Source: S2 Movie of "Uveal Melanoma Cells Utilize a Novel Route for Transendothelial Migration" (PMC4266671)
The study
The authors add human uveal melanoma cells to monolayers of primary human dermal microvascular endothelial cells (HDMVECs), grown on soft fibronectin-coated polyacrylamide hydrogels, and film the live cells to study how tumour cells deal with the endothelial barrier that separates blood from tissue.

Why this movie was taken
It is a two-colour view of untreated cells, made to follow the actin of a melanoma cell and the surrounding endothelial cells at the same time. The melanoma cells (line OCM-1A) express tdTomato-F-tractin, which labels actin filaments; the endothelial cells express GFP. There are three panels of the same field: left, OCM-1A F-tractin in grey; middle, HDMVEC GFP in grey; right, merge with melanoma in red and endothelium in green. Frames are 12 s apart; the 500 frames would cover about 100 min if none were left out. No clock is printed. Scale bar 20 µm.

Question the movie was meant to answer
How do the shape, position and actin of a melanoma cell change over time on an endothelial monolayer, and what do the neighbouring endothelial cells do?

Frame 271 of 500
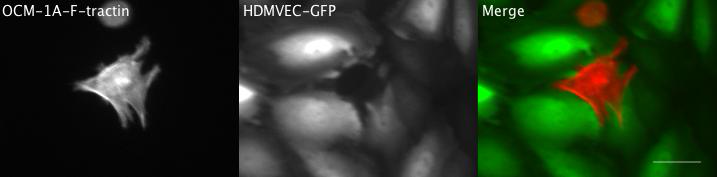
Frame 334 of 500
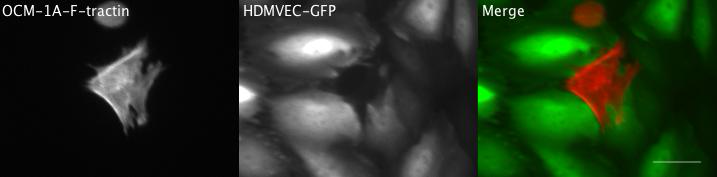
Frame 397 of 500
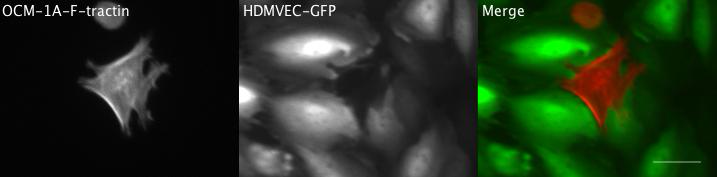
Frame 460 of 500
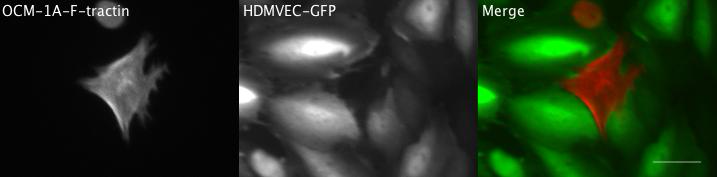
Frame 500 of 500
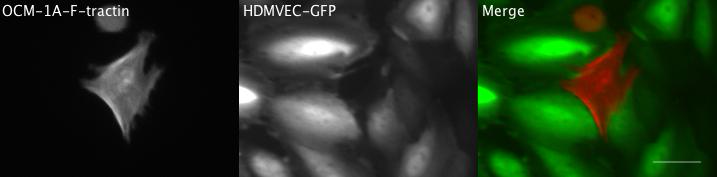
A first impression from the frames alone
Melanoma arms seem to fork around, and repeatedly encircle, a small persistent endothelial remnant. Seen: the margin between these two arms repeatedly closes into a loop around an F-tractin-free window (about frames 243, 300 and 371-397) and reopens (271, 314, 334, 414 onward). By eye, a small isolated GFP-positive spot stays at nearly the same place in the endothelial panel through the second half and lies close to that window. Inference: a strip or post of endothelium may stay anchored there and act as an obstacle, so the arms go around it and bridge over or behind it. This would explain why the cleft keeps returning in one place while the other margins wander. The notes describe the cleft but not the spot. My registration is approximate.

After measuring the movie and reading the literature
Melanoma arms close around an isolated endothelial spot
In one filmed melanoma cell wedging into a blood-vessel lining layer, a small endothelial spot stayed nearly still for about 70 minutes in a notch of the cell, and in five episodes the cell's edges were seen to close into a ring there; whether the spot causes this is untested.

What cannot be tested here comes first. One melanoma cell and one spot were filmed in widefield, and neither companion movie labels endothelium. Whether endothelium is cut, anchored, or acts as an obstacle is therefore untested.

A melanoma cell that wedges itself into an endothelial sheet has to make room. Here it leaves a small piece of endothelium in a notch of its margin. The first reader's observation holds, with a correction: the GFP-positive spot is not just outside the cleft but at its base. It is 3-4 um across and wanders about 1 um from frame 151 to the end. F-tractin closes into a full ring at this site in five episodes, 142-176, 227-253, 293-310, 342-352 and 363-400, 129 of 390 frames in all, with the spot's centre in the hole in 94-100% of the frames of each. Moving the spot 4 px left or 6 px down nearly abolishes this. The fit is not exact: the F-tractin minimum lies a few pixels up and right, F-tractin over the spot rises late, and an unresolved optical offset between the channels could put the spot on the melanoma edge. No ring was found after frame 400.

The likely origin was not in the first reading. Before contact, GFP runs without a resolved dip from the pointed top of the endothelial cell below to the site of the spot, though the image is out of focus. Between frames 50 and 200 a melanoma arm occupies this neck: F-tractin rises from 0.05 to 0.66 of the cell-body level while GFP falls from 55 to 40, later 31. The changes coincide and cannot be ordered. I read the spot as the tip of that cell, separated in projection. Signal in the neck stays above the void, so it may still be continuous.

The causal half of the idea is not shown. Melanoma and endothelium are complementary where tested along the border, so a margin that fills free space would look alike. Spot brightness does not change with closure. Rings also occur elsewhere on the cell, although less often (25, 16, 9 and 5 frames), and the main hole reaches well beyond the spot. The stationary spot and the return to one site fit pinning but do not demand it.

The source paper shows the spot in three rows of Fig 2 without comment and describes protrusions and close contact. Displacement of endothelium by incorporating tumour cells is established (PMC4183660). What remains new is one long-lived endothelial spot, repeatedly ringed. A z-stack with an endothelial membrane label, and removal of the tip, would settle severing and pinning.

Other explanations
1. Anchored post that makes the arms fork and loop (first reader). For: co-location, five ring episodes at one site, 129 frames versus 25, 16, 9 and 5 at other sites on the cell, spot nearly still. Against: holes without this spot do occur (those same counts); spot GFP is the same closed and open (59.1, 58.2); no closure in the last 100 frames though the spot remains; the hole extends well beyond the spot, so it does not fill it; a margin filling free space predicts the same. About 15%.
2. Neck continuous above or below the arm, so no separate fragment. For: neck GFP 31-36 exceeds void 24. Against: blur from both sides would do this. Cannot be told in widefield; compatible with the best explanation.
3. Fragment stuck on, or taken up by, the melanoma cell. For: spot and window both drift right by 2-4 px; F-tractin over it rises late; the unresolved channel offset would put it at the melanoma edge. Against: F-tractin dip throughout. About 12%.
4. Artefact (view of a uniform layer through a gap, bleed-through, misregistration). Against: brighter than the adjacent dim cell, green where red is low, lasts 350 frames. A channel offset could spoil the exact centring but not remove the spot or the rings. About 5%.

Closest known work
Nearest: PMC4183660 (opened in passages). Cancer cells including A375 melanoma incorporate by displacing endothelial cells, creating voids, sometimes with two small holes before one large one; some endothelial cells detach. Same: local displacement. Left as new: a long-lived isolated endothelial spot in a tumour-cell notch with repeated ring closure, in one cell.
PMC4266671 (source, opened): same cell and event; spot visible in Fig 2 but not mentioned.
PMC10238207 (opened in passages): tumour protrusions push endothelial cells laterally and enlarge gaps; no remnant in those passages.
PMC6433661 (opened in passages): melanoma intercalates between brain endothelial cells; fixed electron microscopy; no tip isolation in those passages.
PMC10497540 (opened in passages): protrusions coil around fibres; an analogy only.

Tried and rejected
Rejected: spot outside the window; repeated frames and gross drift; pure view of the dim endothelial cell through a gap. Not kept: first wide-box hole search, which outside closures locked onto unrelated sites. Came out null: spot GFP does not change with closure. Inconclusive: timing order of neck GFP loss and arm arrival; channel registration, where edge anti-correlation favours GFP further left while the F-tractin minimum lies to the right. Ten literature searches used; none returned an isolated endothelial tip ringed by a tumour cell, and two aimed at severed fragments gave nothing usable.

